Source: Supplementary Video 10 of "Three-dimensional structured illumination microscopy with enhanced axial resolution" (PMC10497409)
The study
The authors develop optical and deep-learning methods intended to improve depth (axial) resolution in 3D SIM, and try them on bacteria and on fixed and living mammalian cells. One pipeline denoises data taken at low light and then computationally predicts a volume with equal resolution in all directions.

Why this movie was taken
To try the deep-learning pipeline on live two-colour volumetric imaging. The cells are live human U2OS cells stably expressing LAMP1-EGFP, a lysosomal membrane marker (cyan), and stained with LysoTracker Red, a dye for acidic organelles used to mark the lysosome interior (magenta). No other treatment is stated. Both panels are 3D projections of the same cell: left, raw low-signal 3D SIM reconstruction; right, the same data after two-step denoising and isotropic prediction. The series has 60 volumes; the printed clock runs from 0 to 1522.2 s (about 26 s per volume by calculation). The file has 360 frames, so several frames may share one timepoint; how they are arranged is not stated. Scale bar 5 µm.

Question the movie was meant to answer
How do the labelled lysosomes look and behave over time, and how do the two reconstructions of the same data compare?

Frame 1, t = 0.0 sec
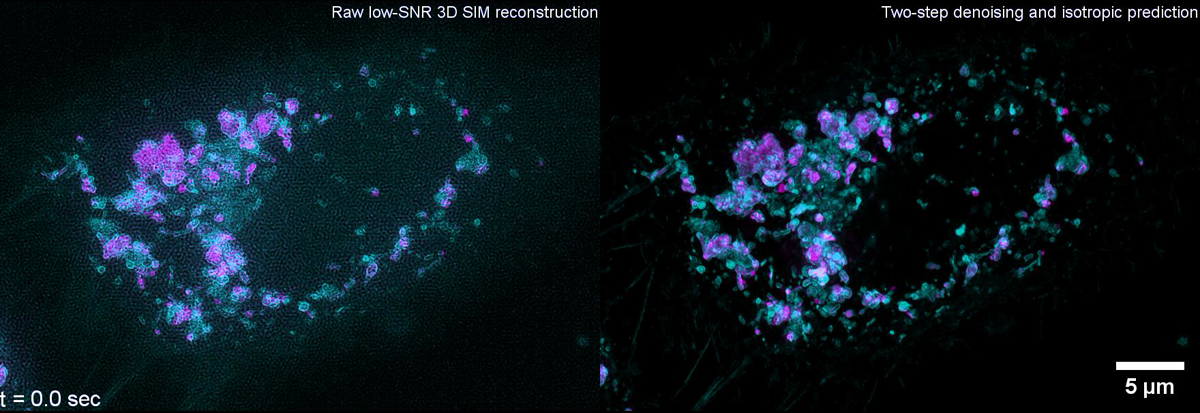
Lysosomes are this cell's degradative and recycling compartments. LAMP1-EGFP marks their limiting membrane, while LysoTracker, a weak base trapped by protonation, reports the acidic interior that the proton-pumping V-ATPase maintains. In other work, lysosomes travel along microtubules, dynein drawing them toward the cell centre and kinesins outward, and they exchange cargo by fusion, brief contacts and tubulation. Filming for about 25 minutes should show how much of this occurs in an otherwise untreated cell, and whether the low-light data can resolve it.

At the start, the lysosomes crowd along one side of a large, nearly empty oval, probably the unlabelled nucleus, with a sparser string around the rest of it. This cluster probably surrounds the microtubule-organizing centre. The population is mixed: the largest bodies, around 2 µm across, have LAMP1 rims enclosing LysoTracker-filled lumens, whereas many small LAMP1 rings hold little dye and may be less acidic late endosomes or carriers. Diffuse LAMP1 within the cluster could be newly made protein in the Golgi, or unresolved small vesicles.

The same large organelles appear in both reconstructions, but the mesh-like noise in the raw one means that fine texture inside lysosomes should not be read as internal membrane. A single frame cannot yet show motion.

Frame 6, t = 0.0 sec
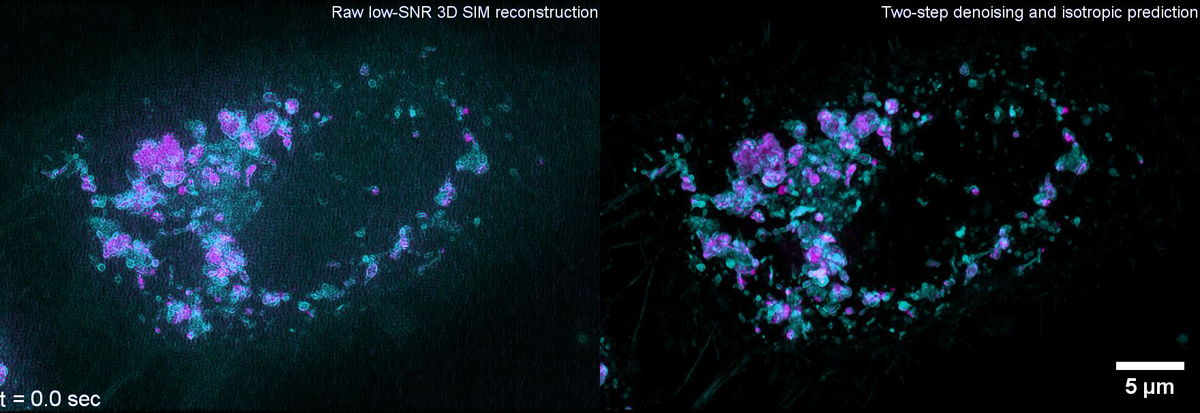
The lysosomes have not had time to do anything here: the clock is still at zero, so these views probably show one stored volume turned slightly, not a living change. Every large LysoTracker-filled body, small LAMP1 ring and thin LAMP1-positive tubule keeps its neighbours and its dye content, so small shifts should not be read as transport, fusion or acidification.

The changing view does bear on the earlier caution about texture. In the raw reconstruction the background mesh gives way to fine streaks, and the grain inside lysosomes changes with it, while their LAMP1 rims persist. That supports treating the grain as noise rather than internal membranes. A larger turn could show whether the vesicles scattered across the presumed nucleus lie above or below it, and how far the clustered lysosomes are stacked in depth rather than truly touching.

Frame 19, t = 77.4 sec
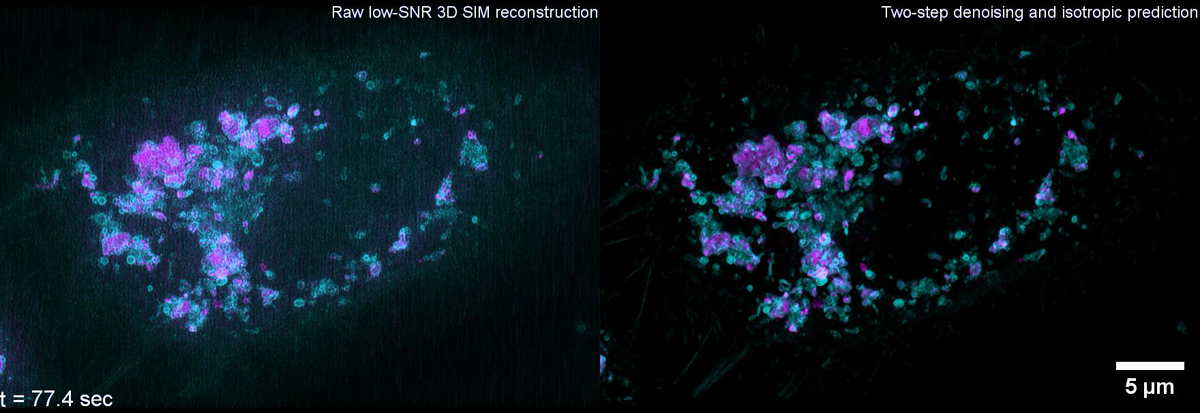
The lysosomes now show two kinds of behaviour. The largest LysoTracker-filled bodies keep their neighbours and most of their dye over 77 s, so their acidity is probably steady and they are held in place, perhaps by crowding, tethering or opposing motors. The smaller LAMP1 rings around and between them rearrange from one timepoint to the next, while holding still between views that share a clock time, so this is real movement in the cell.

Small dye-rich bodies appear along the lower edge of the cluster at 25.8 s and are gone from there by 51.6 s, probably by microtubule transport. At 26 s per volume, vesicles travelling around 1 µm/s would move too far to be followed individually. Some show little LAMP1; if the two channels were recorded in turn, movement could separate membrane from lumen. A thin LAMP1 tubule bridging vesicles within the cluster is no longer distinct by 77 s, but neither fission nor fusion is resolved. The diffuse LAMP1 patch stays put, which fits the Golgi better than freely moving vesicles.

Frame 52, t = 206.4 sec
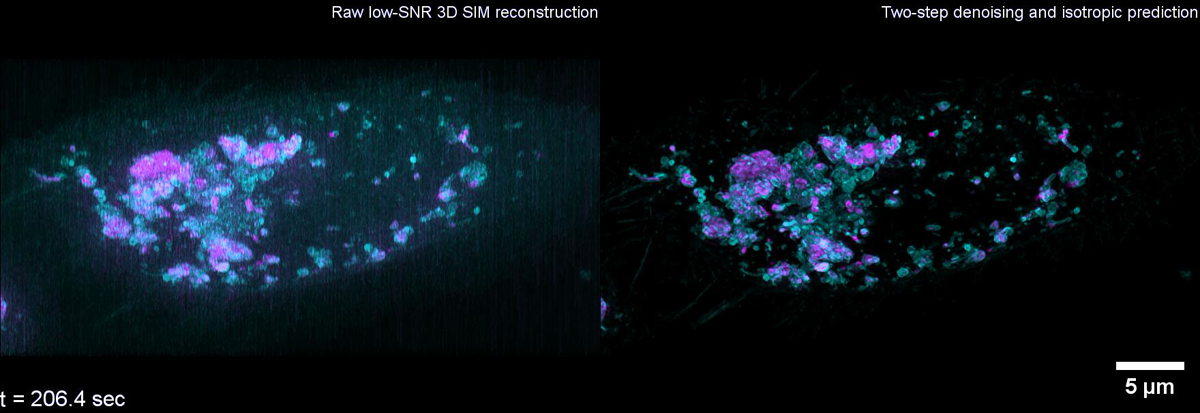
The large lysosomes still hold their neighbours and their LysoTracker from 77 to 206 s, so their lumens probably stay acidic. The nuclear region looks flattened only because the view is tilting; brighter overlap within clusters should not be read as acidification or fusion.

Smaller organelles are remodelling by drawing out membrane. At the far nuclear end, a LysoTracker-rich lysosome resting on a cluster of LAMP1 rings stands off it on a thin stalk; by 206 s it sits clear, joined by that stalk to a dye-poor LAMP1 ring about 1.3 µm away. In the small clump farthest from the largest dye-filled bodies, a LAMP1 strand about 2 µm long and nearly dye-free reaches outward by 206.4 s, where only a short stub was distinct at 180.6 s. Both strands are probably membrane tubules, held out by motors or tethers.

Beside the diffuse LAMP1 patch, an elongated LysoTracker-rich body keeps a length of about 1 to 1.5 µm while its tail bends, and a second dye-rich body lies at the tail by 206 s. It could have pinched off or arrived; neither is resolved.

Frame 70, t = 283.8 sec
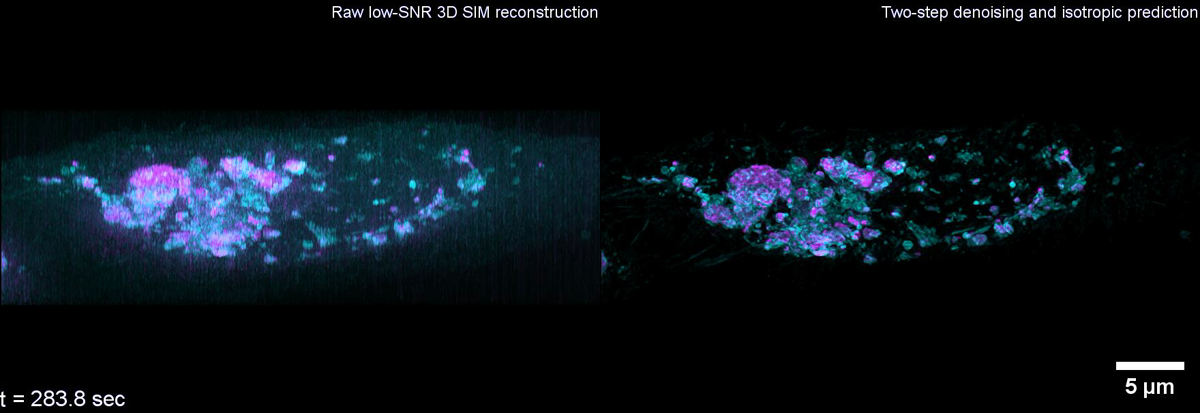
A group of lysosomes that had kept its neighbours now comes partly apart. In the chain at the upper edge of the cluster, the outermost LAMP1-bright lysosome touches its LysoTracker-rich neighbour at 258 s but sits across a clear gap by 283.8 s. The outer lysosome and the far end of the chain stay where they were; the dye-rich neighbour and the body beside it shift inward by a few tenths of a micrometre. The gap appears between timepoints in both reconstructions, so the movement is real. A motor pull or relaxing crowding would explain it. Fission is less likely because the two already looked like separate bodies, though no shared membrane can be excluded.

Just below, dye-poor LAMP1 rings gather into a compact group by 232 s and stay together, possibly docking without visible fusion or dye gain. The thin LAMP1 strand from the outermost clump persists in the processed volume through 283.8 s, and the stalked lysosome at the far nuclear end stays joined to its ring, so both extensions are lasting.

The lower lysosomes seem to merge with the diffuse LAMP1 patch only because the view is more oblique.

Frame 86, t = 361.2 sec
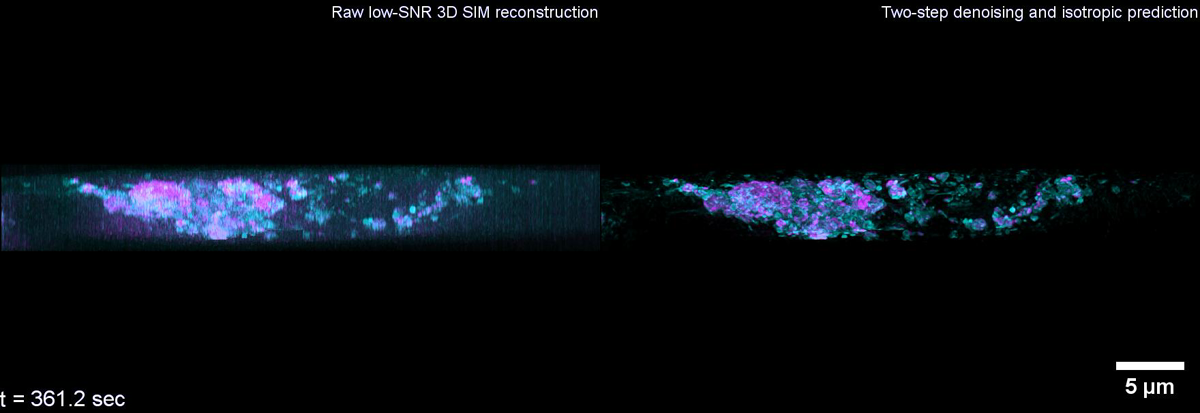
The outer lysosome of the upper chain stays apart from its former neighbours through 361 s, so the separation is lasting. Its appearance also changes: a compact oval at 309.6 s, it has two lobes by 335.4 s, the upper richer in LysoTracker and the lower in LAMP1. Either a LAMP1-rich, less acidic vesicle has docked against it, or one body has turned or been stretched, or two bodies stacked in depth are being separated by the steepening view; content exchange is not shown.

The largest lysosome keeps its dye and neighbours, consistent with steady acidity and anchoring.

Now seen nearly edge-on, the cluster occupies several micrometres of depth, so many organelles that looked adjacent are probably stacked. Small LAMP1 vesicles lie at different heights across the presumed nuclear region, but remaining tilt mixes depth with lateral position, so which are above or below the nucleus is unsettled. The processed volume keeps outlines where the raw one smears them, though it cannot alone prove contact.

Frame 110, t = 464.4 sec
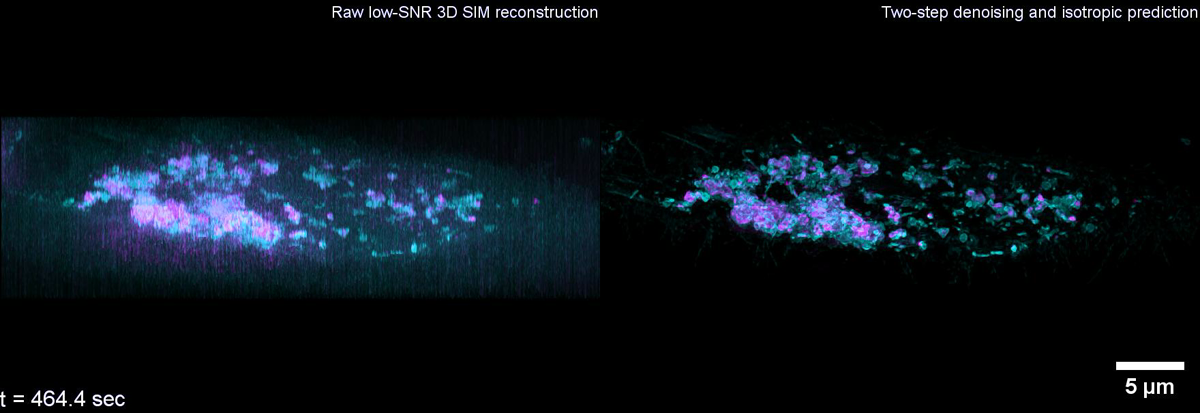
One lysosome is now being carried along the nuclear margin while the rest of the system holds its arrangement. The stalked, LysoTracker-rich body at the far nuclear end moves about 2 µm along the cell's long axis, toward the main cluster, between 361 and 464 s. It advances roughly half a micrometre in every volume, and the changing view does not alter positions along that axis, so this is real. Its net speed, near 0.02 µm/s, is far below a typical motor run and suggests pausing, opposed motors or drag.

The cluster appears to split into a dye-rich band and a looser, more LAMP1-dominated one, but the gap widens between views sharing the 412.8 s clock time, so this is mainly viewing angle. The large lysosomes stay LysoTracker-rich, consistent with sustained acidity and anchoring. At its thinnest, the imaged slab is about 4 µm deep; the cluster ends flatly at one face and may be cut off there.

The two-lobed body resolves into a LysoTracker-rich and a LAMP1-rich lysosome with a gap between them, so they were probably neighbours stacked in depth.

Short LAMP1 streaks along the nuclear edge persist from 412.8 s and could be tubules or aligned vesicles.

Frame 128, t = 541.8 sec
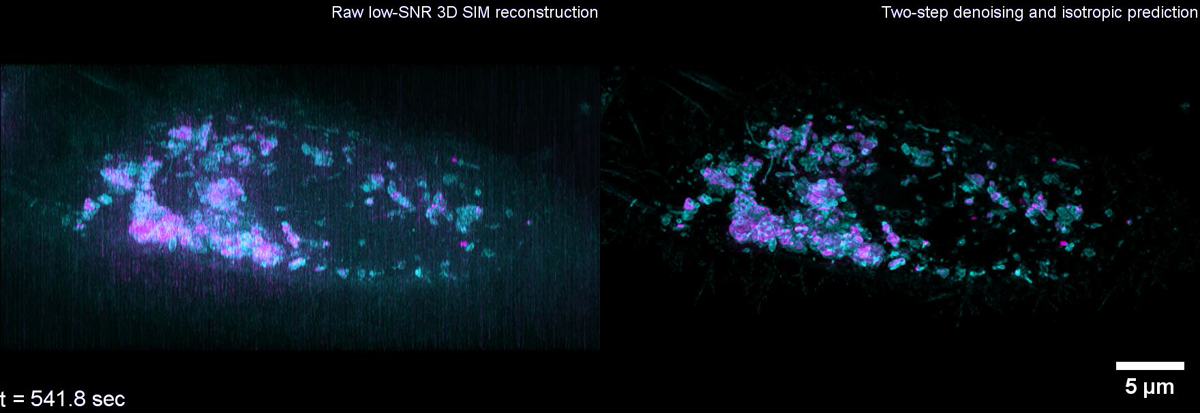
The lysosomes keep their overall arrangement from 464 to 541.8 s, and most apparent spreading is the view opening up again. The central group seems to lift off the dye-rich lower band, but its gap widens even between views sharing a clock time, so these organelles were probably overlapping in depth. The lower band stays LysoTracker-rich, consistent with sustained acidity. The stalked lysosome near the far nuclear end stops its advance by about 490 s, as if captured or tethered.

Membrane extensions come into view as the tilt eases. Two thin, nearly dye-free LAMP1 strands lead from the outermost clump: one spans the gap toward a neighbouring clump, the other runs outward. They are probably tubules, and the raw volume shows both faintly by 541.8 s. The LAMP1 streak along the lower nuclear edge remains a row of short segments, favouring aligned vesicles or broken tubules.

Beside the LAMP1-ring cluster at the far end, a LysoTracker-rich body already present at 464 s shifts about half a micrometre by 541.8 s. Other LysoTracker-rich, LAMP1-poor spots become distinct then in both reconstructions, probably through transport along unseen routes.

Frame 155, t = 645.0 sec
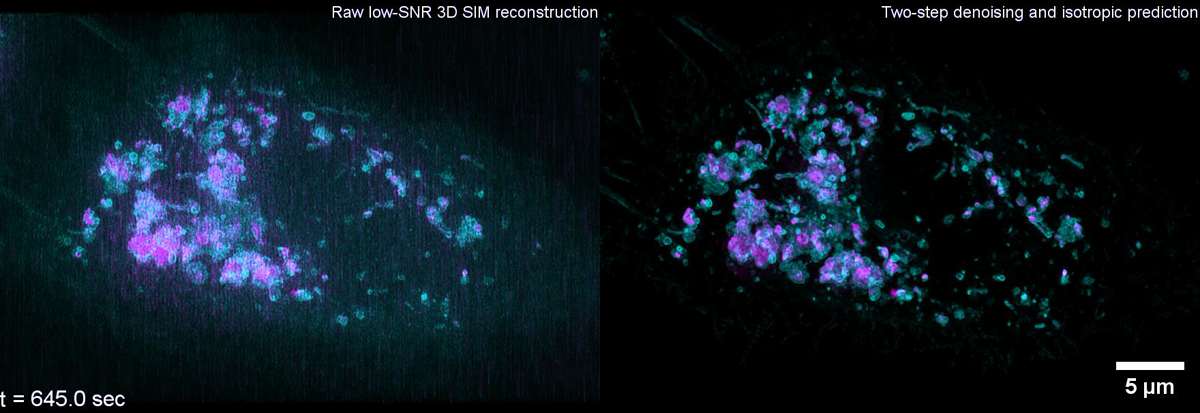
The lysosomal system keeps its stable core while its smaller carriers and tubules rearrange. The large central and lower lysosomes retain their neighbours and LysoTracker through 645 s, consistent with sustained acidity and anchoring. Their widening separation is mostly the view opening up, which also exposes the diffuse LAMP1 patch again.

Of the LysoTracker-rich spots seen at 541.8 s, the one beside the far-end LAMP1-ring cluster stays within about a micrometre through 645 s, usually with a LAMP1-rich partner, so it is a tethered or paused lysosome. One nearer the nuclear region is gone by 567.6 s, through transport, dye loss or leaving the imaged volume.

Both LAMP1 strands on the outermost clump persist; the bridging one spans about 2.5 µm to the neighbouring clump, and the outward one is also clear in the raw volume. A ring-tipped LAMP1 tubule stands out from the central group by 619.2 s, and another fine strand links the main cluster to a small ring by 645 s. Over the nuclear region, a thin LAMP1 process joins two small bodies by 645 s. Such lasting extensions favour tubules held by motors or tethers over passing rows of vesicles.

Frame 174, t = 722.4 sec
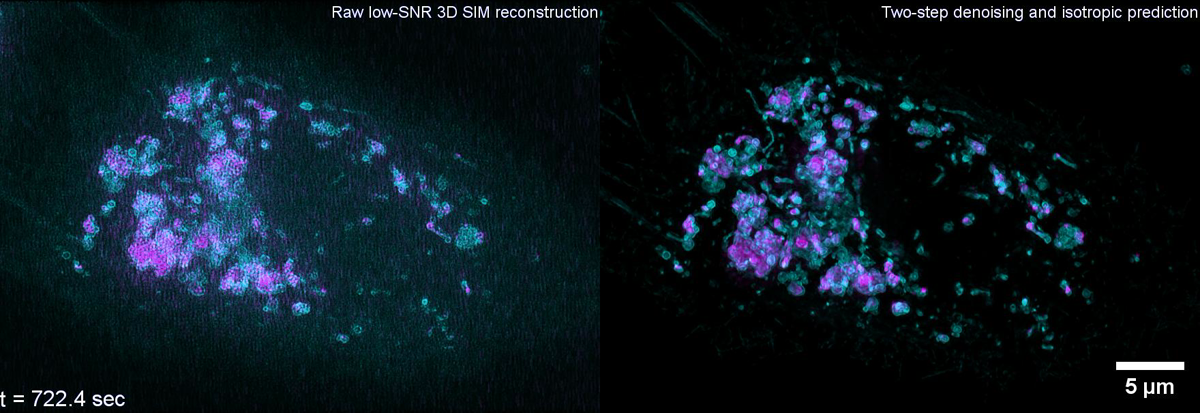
The lysosomes keep their fixed core while one thin membrane bridge loses an attachment. The LAMP1 strand spanning from the outermost clump to its neighbour still reaches the clump at 670.8 s, but by 722.4 s its end hangs free across a dark gap, in both reconstructions. The tubule was probably cut or pulled loose there. Fission would explain it, but the moment of breakage falls between volumes. The clump's second strand, reaching outward for about 2.5 µm and nearly free of dye, stays attached; a tube this thin may hold too little acidic lumen to show.

The strand that reached from the main cluster to a small ring stops short of it by 670.8 s, yet stays on the cluster, so it has shortened or the ring has moved off. Over the nuclear region, two small bodies bridged by LAMP1 at 645 s are apart by 670.8 s, while a faint LAMP1 process remains beside one of them through 722.4 s.

The LysoTracker-containing body beside the far-end ring cluster stays in place. The large lysosomes remain LysoTracker-rich; their returning raw grain follows the near face-on view, not a change in acidity.

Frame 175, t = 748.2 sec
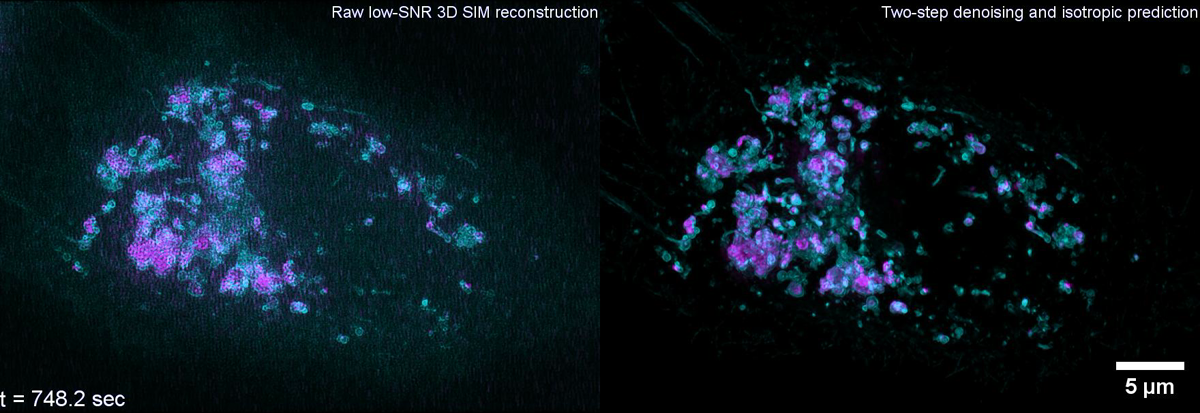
The lysosomes keep their large dye-filled core over these 26 s, while LAMP1 membrane at its margins rearranges. The outward tubule from the outermost clump stays in place as a continuous curve running up to the clump in both reconstructions. Its persistence favours a membrane extension over a passing row of vesicles, probably held out by a motor or tether. The other strand, which had bridged to the neighbouring clump, remains cut off: a small LAMP1 ring now lies in the gap near its former base. The ring could be a piece of the broken tubule or a passing vesicle; budding is not shown.

Deeper in the cluster, a LAMP1-rich bridge now spans the gap between a large lysosome group and a neighbouring clump of small rings. It could be a tubule or an arriving vesicle, and neither fusion nor dye transfer is visible.

The faint LAMP1 process over the nuclear region is still there in both reconstructions, and the stalked lysosome at the far nuclear end keeps its ring and its dye, so these thin connections outlast many of the contacts around them.

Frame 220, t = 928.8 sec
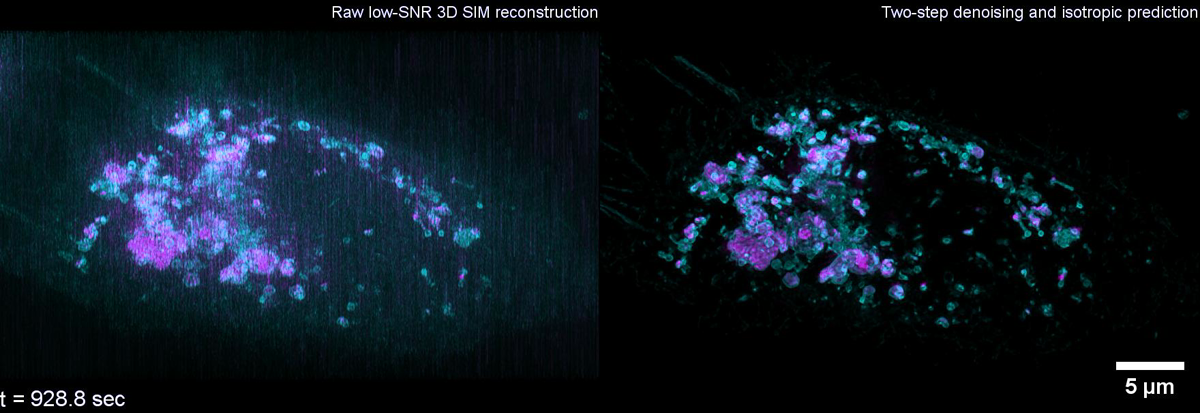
The lysosomes hold their dye-rich core for another 180 s while one tethered lysosome changes partners. At the far nuclear end, the stalked LysoTracker-rich body stays put to 799.8 s, then lies more than 1.5 µm away at 825.6 s, trailing its dye-poor LAMP1 ring. By 851 s it has joined a group of small dye-containing bodies, where it stays through 928.8 s. A hold lasting minutes followed by one quick step suggests release of a tether and a short motor run.

At the lower end of the main cluster, an irregular dye-containing piece becomes a compact, rounded LAMP1-bound lysosome by about 877 s and stays so. Fusion of small bodies, rounding of a stretched one, or simple separation could explain this.

The outward tubule on the outermost clump remains distinct in both reconstructions through 928.8 s, so it is a long-lived extension. The detached strand nearby behaves differently: it curls by about 800 s and is reduced to short fragments by 825 to 851 s, consistent with a cut tubule breaking up. The returning tilt stacks organelles and blurs the raw volume, so the brighter core is not evidence of acidification.

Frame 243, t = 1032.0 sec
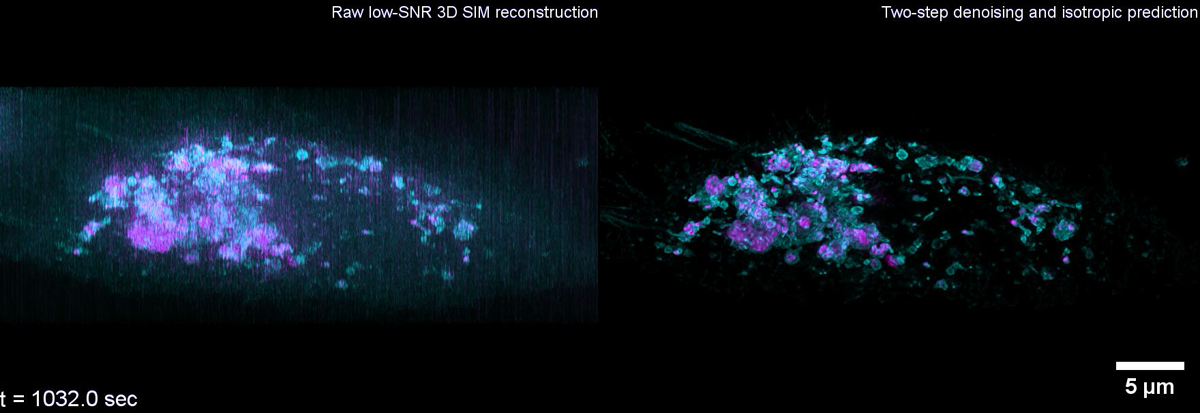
The lysosomes keep their dye-rich core from 928.8 to 1032 s, while a few bodies on its nuclear side change form. At the cluster's lower end, the small rounded lysosome closes its gap to the larger neighbour by 954.6 s, and by 980.4 s it has become a slanted, multi-lobed LysoTracker-rich body that persists to 1032 s. Because the switch falls between timepoints, it is probably real: the organelle may have been stretched, turned, or be several small lysosomes regrouping. Beyond it lies a separate outlying lysosome. At 1032 s its LysoTracker and LAMP1 signals sit about 0.7 µm apart; two touching vesicles, or movement if the channels were recorded in turn, could explain this.

In the upper cluster, an elongated dye-rich body stays beside its larger neighbour from 954.6 s, more like stable docking than passing transport. Its stronger signal may be added depth rather than acidification.

The small dye-containing bodies at the far nuclear end remain grouped, including the stalked one, so those carriers have probably paused. The outward LAMP1 tubule is still traceable. Straight, dye-free LAMP1 strands toward the cell margin persist; these may be surface projections carrying some LAMP1.

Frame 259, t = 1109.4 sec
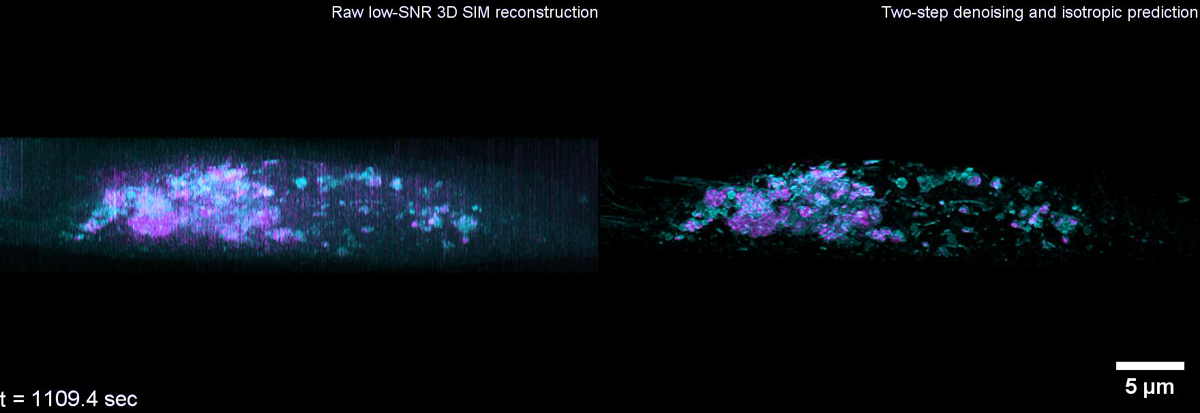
The lysosomes keep their dye-rich core through 1109.4 s, and two lysosomes at the cluster's lower, nuclear-side end are brought into line by the steepening view. The lobed, LysoTracker-rich body and the outlying lysosome beyond it keep their positions along the cell's long axis, which tilting does not alter, so their apparent joining by 1057.8 s is mostly overlap in depth. Neither stretching nor docking is needed to explain it.

The outlying lysosome does change in one respect. Its LysoTracker, displaced to one side at 1032 s, lies largely within the LAMP1-marked body at 1057.8 s, then sits at one edge again by 1083.6 s, while the LAMP1-rich part stays visible through 1109.4 s. Two vesicles in contact, or small movements if the channels were recorded in turn, would explain this; loss and recovery of acidity is less likely.

The elongated dye-rich body in the upper cluster stays beside its larger neighbour, strengthening the case for stable docking. The bright LAMP1 vesicle at the upper nuclear edge also holds its place, as does the group at the far nuclear end, so tethering or paused transport still dominates.

